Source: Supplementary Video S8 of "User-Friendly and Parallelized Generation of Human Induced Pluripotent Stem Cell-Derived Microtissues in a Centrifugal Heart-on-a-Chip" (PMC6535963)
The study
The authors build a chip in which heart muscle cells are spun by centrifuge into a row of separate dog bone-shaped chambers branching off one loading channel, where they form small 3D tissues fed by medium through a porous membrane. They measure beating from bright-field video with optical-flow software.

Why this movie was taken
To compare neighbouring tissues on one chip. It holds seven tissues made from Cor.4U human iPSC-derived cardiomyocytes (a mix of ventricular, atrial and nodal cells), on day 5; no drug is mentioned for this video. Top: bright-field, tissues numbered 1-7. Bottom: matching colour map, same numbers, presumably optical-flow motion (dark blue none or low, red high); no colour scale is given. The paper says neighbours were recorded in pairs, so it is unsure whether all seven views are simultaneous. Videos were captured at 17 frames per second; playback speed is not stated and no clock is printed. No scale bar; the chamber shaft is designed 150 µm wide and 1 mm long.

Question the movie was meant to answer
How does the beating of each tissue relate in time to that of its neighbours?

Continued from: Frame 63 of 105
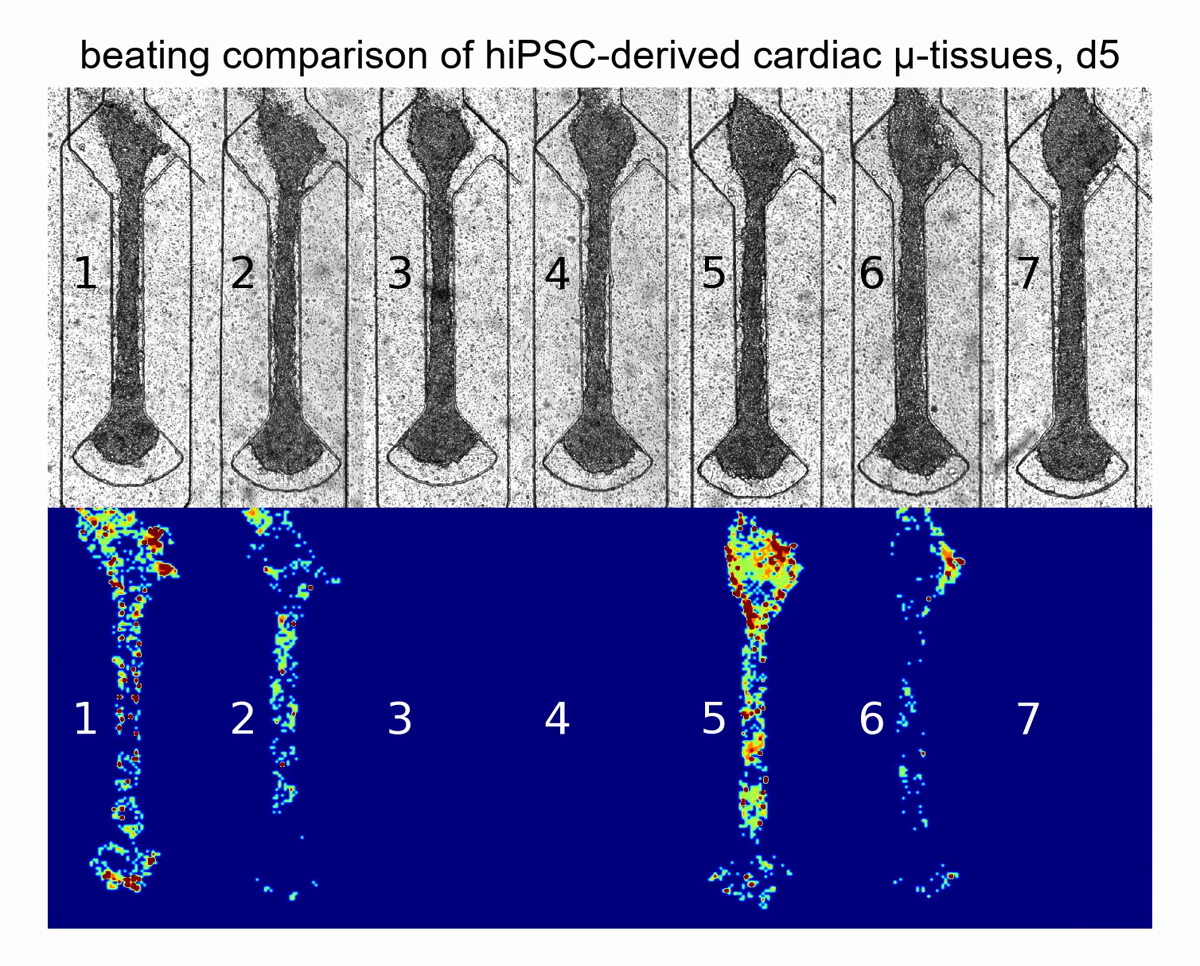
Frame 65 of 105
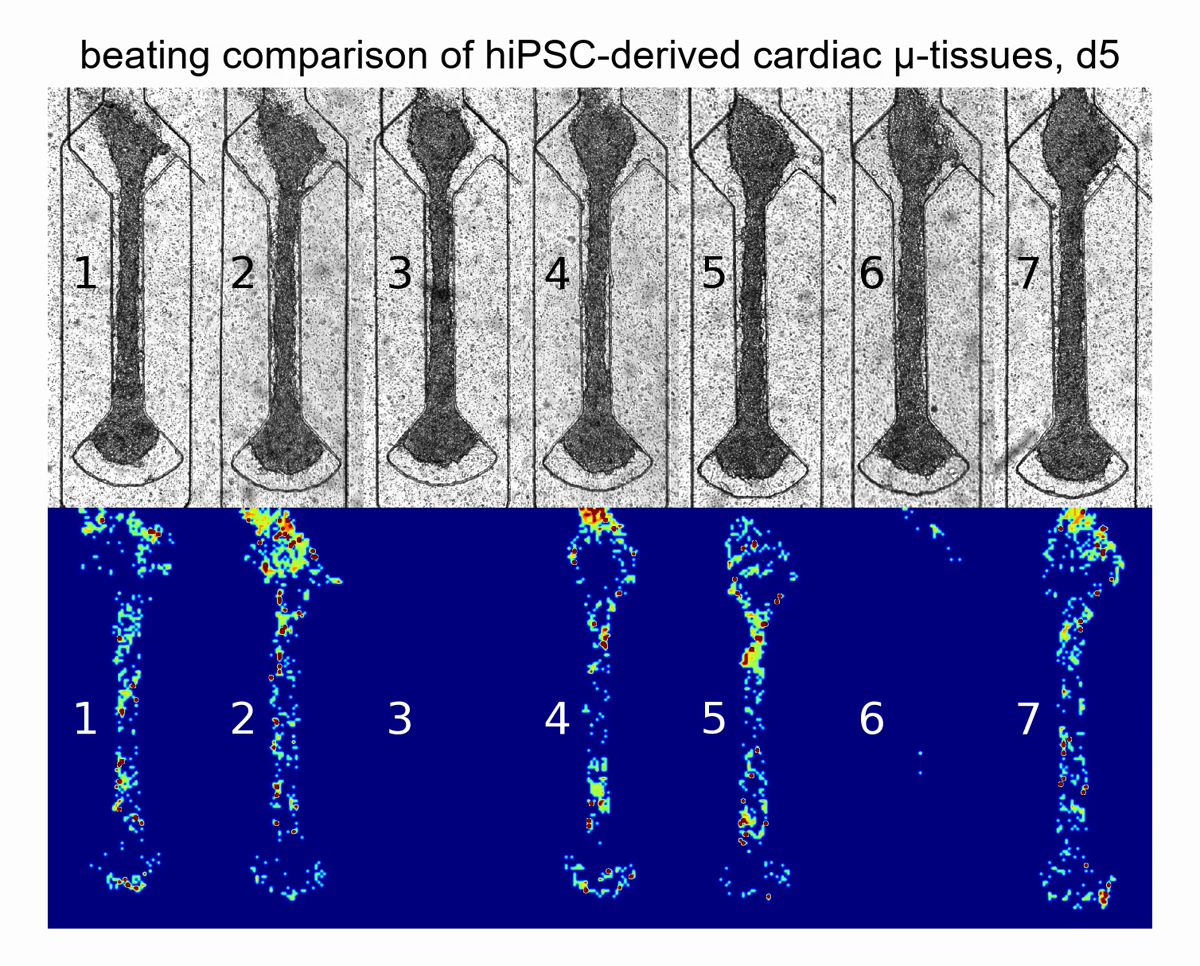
Tissues 4 and 7 fire almost together, though each keeps its own cycle. Faint specks of motion in 4 become knob-to-knob motion one frame later, when 7 also starts moving along its length. Tissue 4 has again cycled in about 22 frames (1.3 s at the stated capture rate), and 7 in about 21. Their lag has shrunk from four to two to at most one frame, so if capture was simultaneous, the faster pacemaker in 7 is catching up. Seeing 7 overtake 4 next would support chance alignment over locking. Both again move most at the cap facing the loading channel.

Tissue 4 still trails 5 by about three frames, which fits similar rates as well as weak coupling. In 5, the channel-side knob and neck quieten, then the neck surges while the knob stays quiet, repeating the uneven turn, probably into relengthening.

Tissue 1 dips while 2 stays active in its channel-side knob. Tissue 6 is nearly at rest, its channel-side flank slowing last, and 3 is still.

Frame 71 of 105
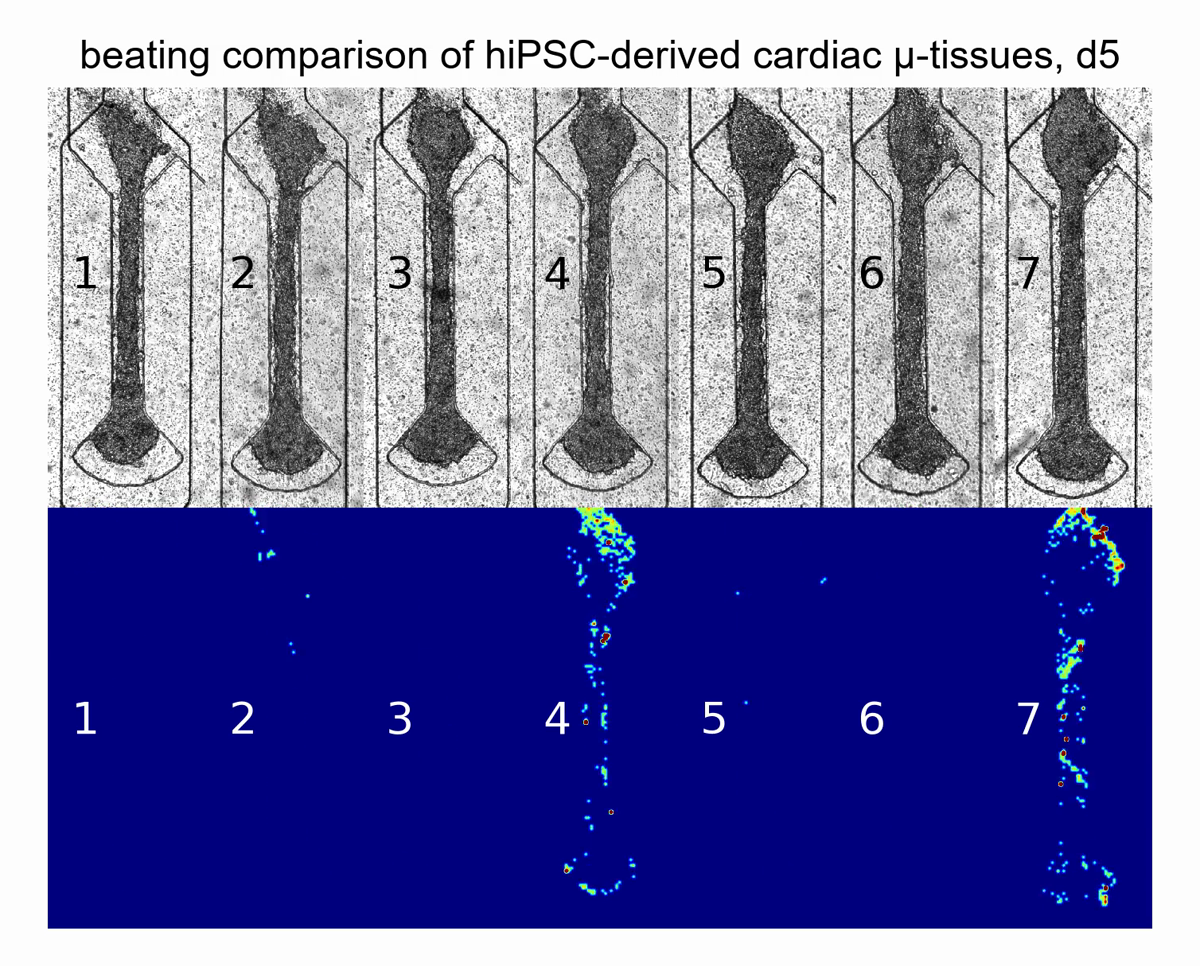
Tissues 1, 2 and 5 relengthen to rest, while 4 and 7 turn from shortening into relaxation. Tissue 1 surges after its dip. One frame later tissue 2's channel-side knob surges, having quietened while the shaft kept moving, so this regional delay has now recurred over several beats. Tissue 2 is down to a few specks as 1 falls still. Their lag thus stays at a frame or less through this beat, so onset-timing error is a less likely explanation for its narrowing.

Tissue 7 dips and starts moving again in its neck about a frame before 4 does, though it did not start earlier. Its shortening phase may be slightly briefer, so only the next onset can show whether 7 overtakes 4.

In bright-field, 1 and 5 each complete shortening and return in about seven or eight frames (0.4 to 0.5 s at the stated capture rate); the map stretches this to nine or ten because it compares frames about three apart. They cycle in roughly 17 and 22, so their rates differ mainly in the pause, as expected if pacemaker cells depolarise at different speeds between beats. The loose clump beside 5 twitches as 5 relaxes, earlier in 5's cycle than before. Tissues 3 and 6 rest.

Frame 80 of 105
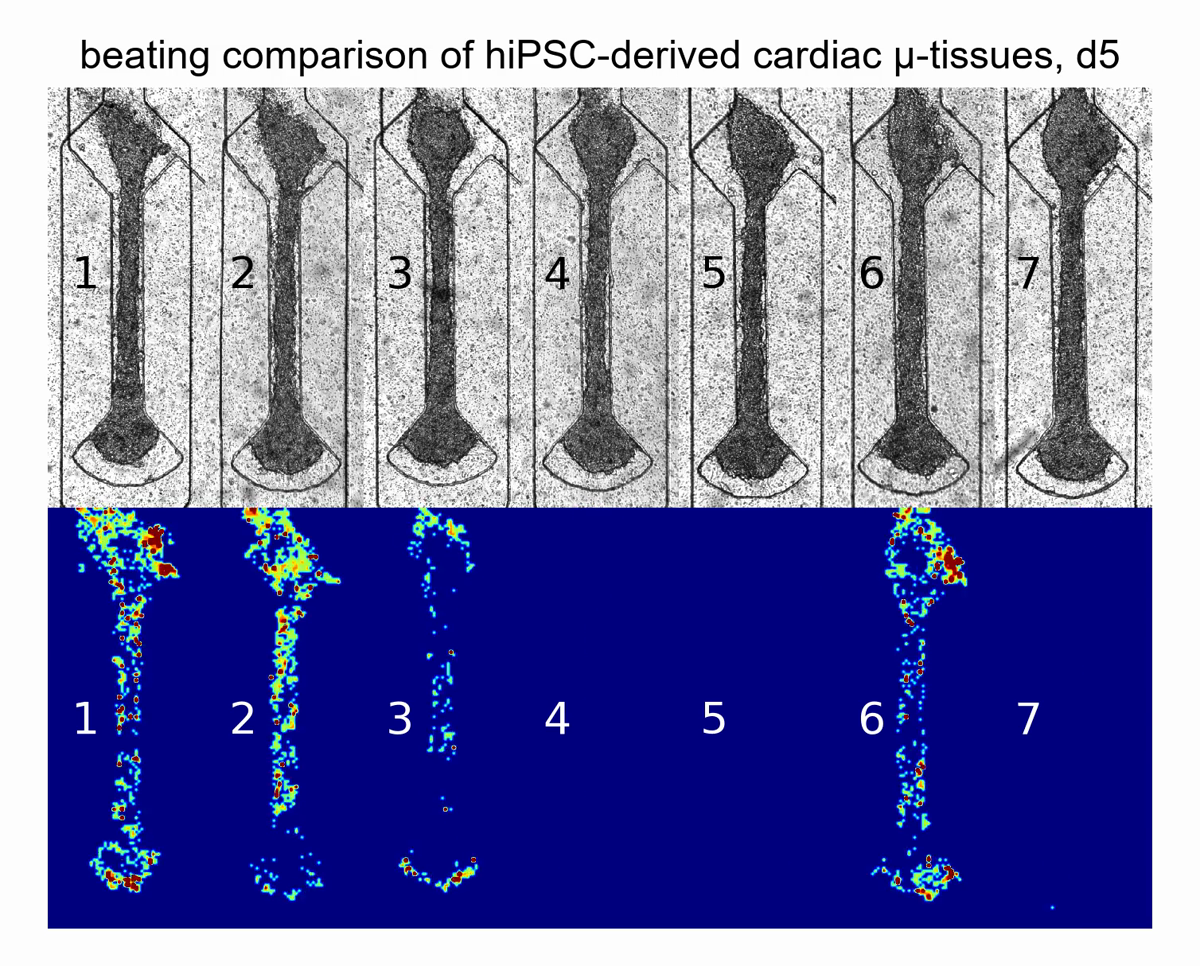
Tissues 3, 6, 1 and 2 each fire their next beat, and the gap between 1 and 2 has nearly closed. Tissue 1 shows a few specks of motion, then one frame later both strips move along their lengths, so 2 trails by at most one frame. Their lag has gone from three to two, two, one and now one or less. Fixed conduction from 1 to 2 would not shrink like this; a slightly faster pacemaker in 2 would, although weak mutual coupling could also draw them together. If 2 overtakes 1 next, drift is favoured.

Tissue 3 restarts after about 23 frames and 6 five or six later, keeping their steady spacing, while 6's lag behind 7 widens to about thirteen, as unequal pacemakers predict. In 3, the blind-end knob again quietens while the shaft moves, then resumes, probably recoiling late.

Tissues 4 and 7 relax to rest within about a frame of each other; 5 stays still.

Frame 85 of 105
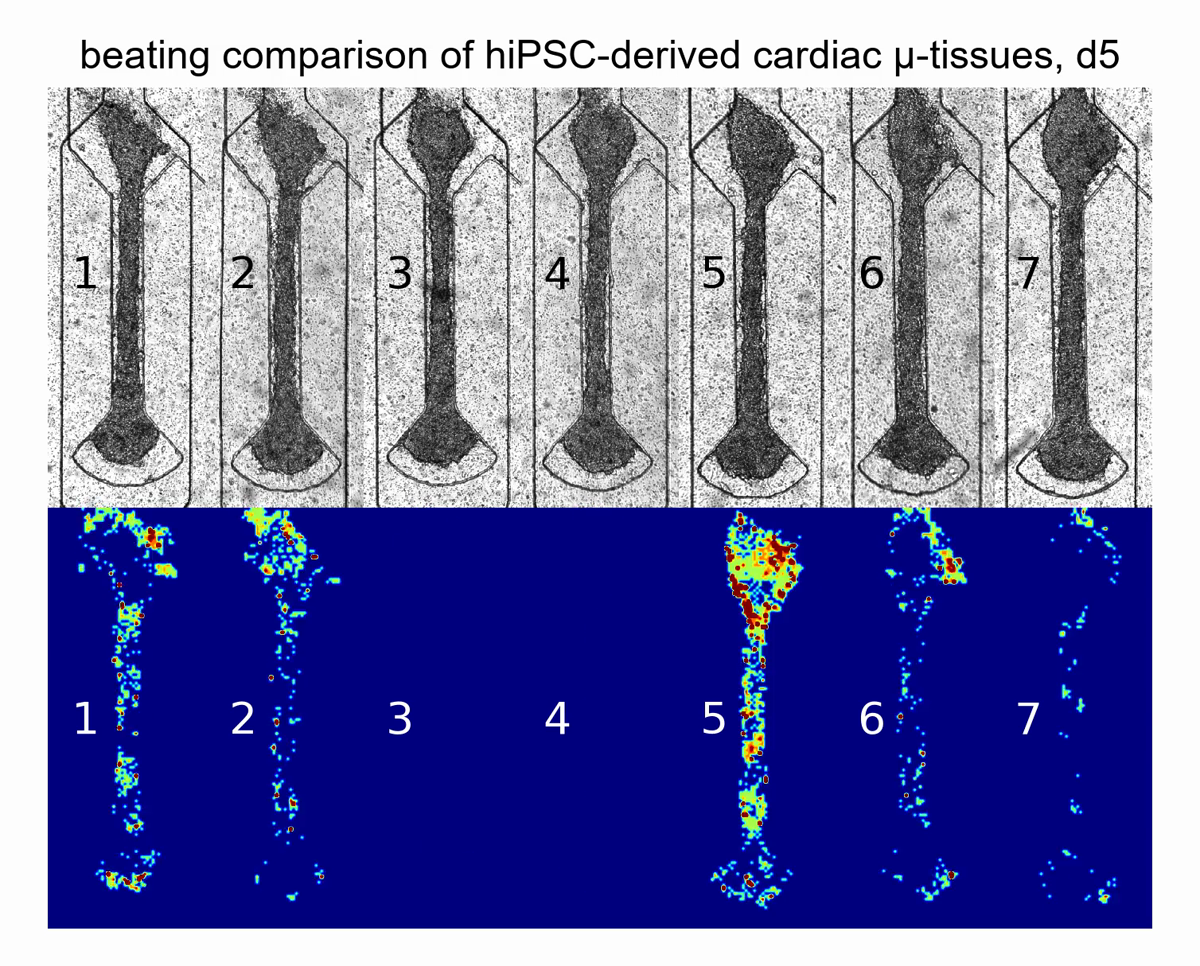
Tissue 7 has overtaken tissue 4: it restarts sparsely from knob to knob while 4 is still silent. Their order has reversed after lags of four, two and at most one frame, with 7 again cycling in about 20 frames (1.2 s at the stated capture rate). If capture was simultaneous, a faster pacemaker passing a slower one explains this better than locking.

Tissue 5 restarts after about 22 frames, again first in its channel-side knob and neck, supporting a stable local cause. Its last two maps are similar, as in earlier beats, because both span the move from rest to the shortened state.

Tissues 1 and 2 dip in the same frame, then surge, but 2's shaft quietens first. Their lag has therefore closed, though only the next onset can show overtaking. Tissue 2's channel-side knob still peaks after its shaft. Tissue 3 relaxes to rest, 6 is relaxing, and both passed through relengthening as before.

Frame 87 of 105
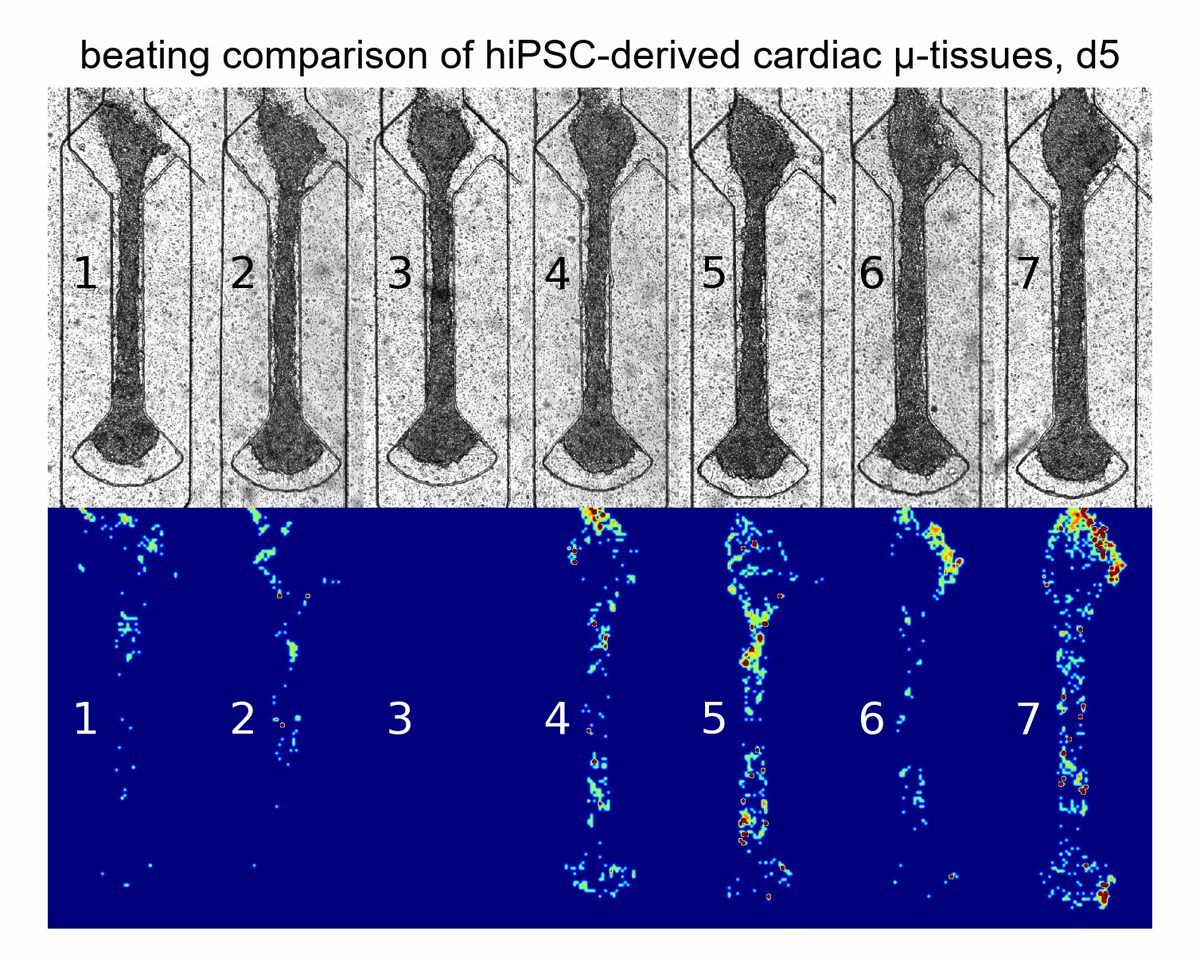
Tissue 4 now fires about two frames after 7, which completes the overtaking. Motion appears in 4 from knob to knob after complete stillness, about 22 frames (1.3 s at the stated capture rate) after its previous onset. Tissue 7 first trailed 4 by four frames, then two, then at most one, and now leads by two. If capture was simultaneous, neither strip appears to pull the other into step: 7's pacemaking cells probably just reach threshold sooner each cycle. Both again move most at the cap facing the loading channel.

Tissue 5 quietens in its knob and neck, then its neck surges while the knob keeps fading, repeating its uneven turn into relengthening. Tissue 4 still trails 5 by three or four frames, so similar rates or weak coupling both remain possible there.

Tissues 1 and 2 relax nearly together. Tissue 6 fades, its channel-side flank slowing last, and 3 rests.

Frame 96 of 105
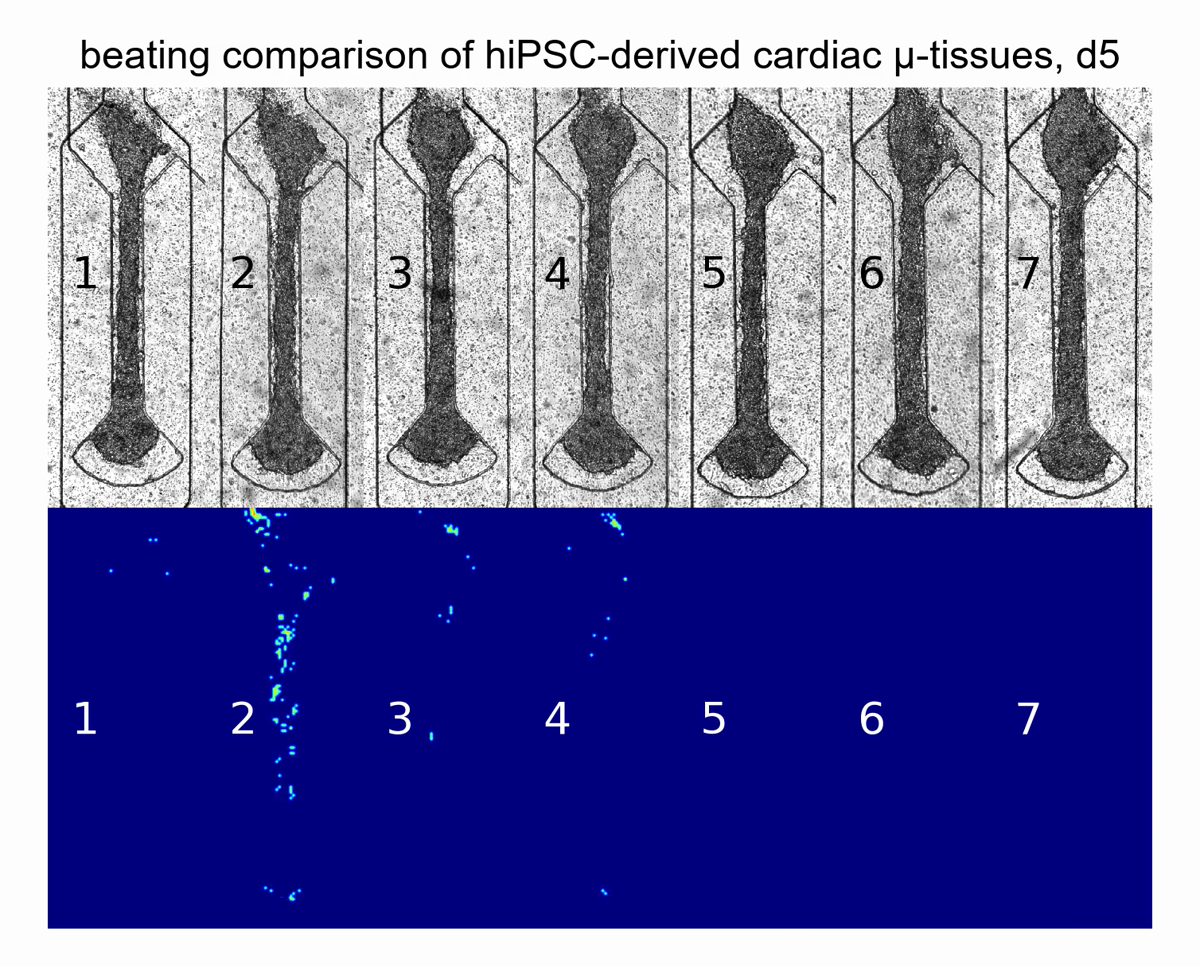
Tissue 2 now leads tissue 1, reversing the order of every earlier beat. Motion runs through 2's channel-side knob and shaft, with little at its blind end, while 1 shows only a few specks. Their lag has gone from three frames to none and now changed sign, which fixed conduction from 1 to 2 cannot explain. If capture was simultaneous, a slightly faster pacemaker in 2 is the simplest cause, although the lead is one frame at most and weak mutual coupling with jitter remains possible.

The loose clump beside 5 beats again, about 19 frames after its last onset, now while 5 itself is mid-beat. Its start has moved from about 14 frames after 5's onset to 10, 8 and now 4. Both lie in one chamber and one view, so this drift is not a recording artefact: cells without firm contact keep their own pace even beside a beating tissue.

Tissue 3 also begins to stir, on its usual cycle of about 23 frames (1.4 s at the stated capture rate). Its few specks lie mainly toward the channel end, too sparse to locate an origin.

Tissues 7 and 4 each dip, surge and relax, but 7 reaches rest first while 4 still has specks, so the overtaking carries through the whole beat. In 5, the channel-side knob again surges after the neck, probably recoiling late, before the strip rests. Tissue 6 rests too.

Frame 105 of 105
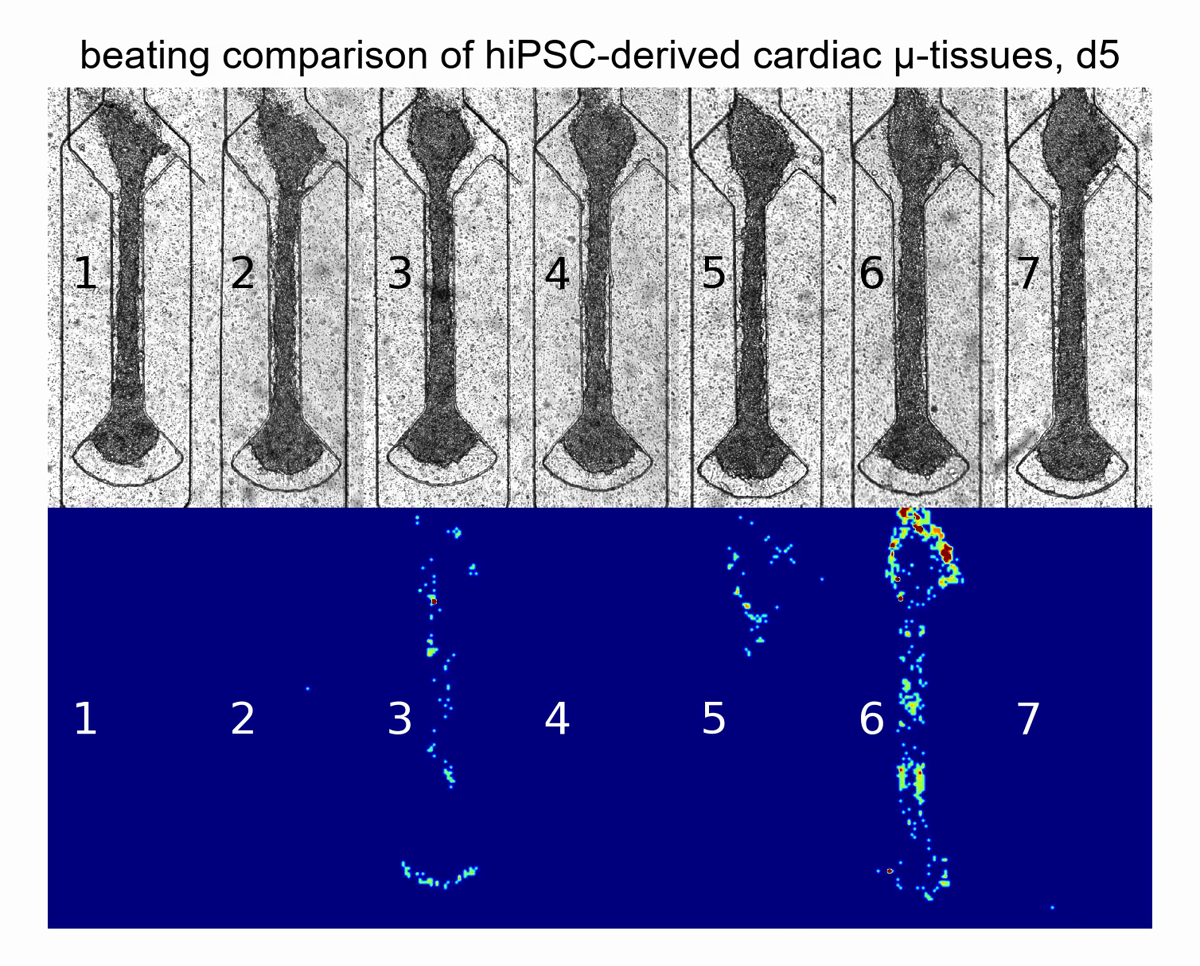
Tissue 2 stays slightly ahead of 1 as both shorten, relengthen and rest: they dip and surge in the same frames, but 2's late motion is sparser. This supports a faster pacemaker in 2. Its channel-side knob again surges after its shaft, probably recoiling late.

Tissue 3 fires almost with 1 and 2, but its longer cycle makes this look like chance alignment. Its blind-end rim and part of its shaft are still moving late in the beat. Tissue 6 follows 3 by about five frames, after its usual 23 or so, while its lag behind 7's last beat reaches about seventeen.

Tissue 5 begins again in its channel-side knob and neck, still without motion farther along the shaft. It trails 2 by about nine frames, up from three or four last beat, repeating the earlier drift. Tissues 4 and 7 rest.

If capture was simultaneous, most neighbours appear to beat as independently paced strips at roughly 1 to 1.4 s. The steady spacings of 3 with 6 and 4 with 5 probably reflect similar rates, though this recording cannot exclude coupling.

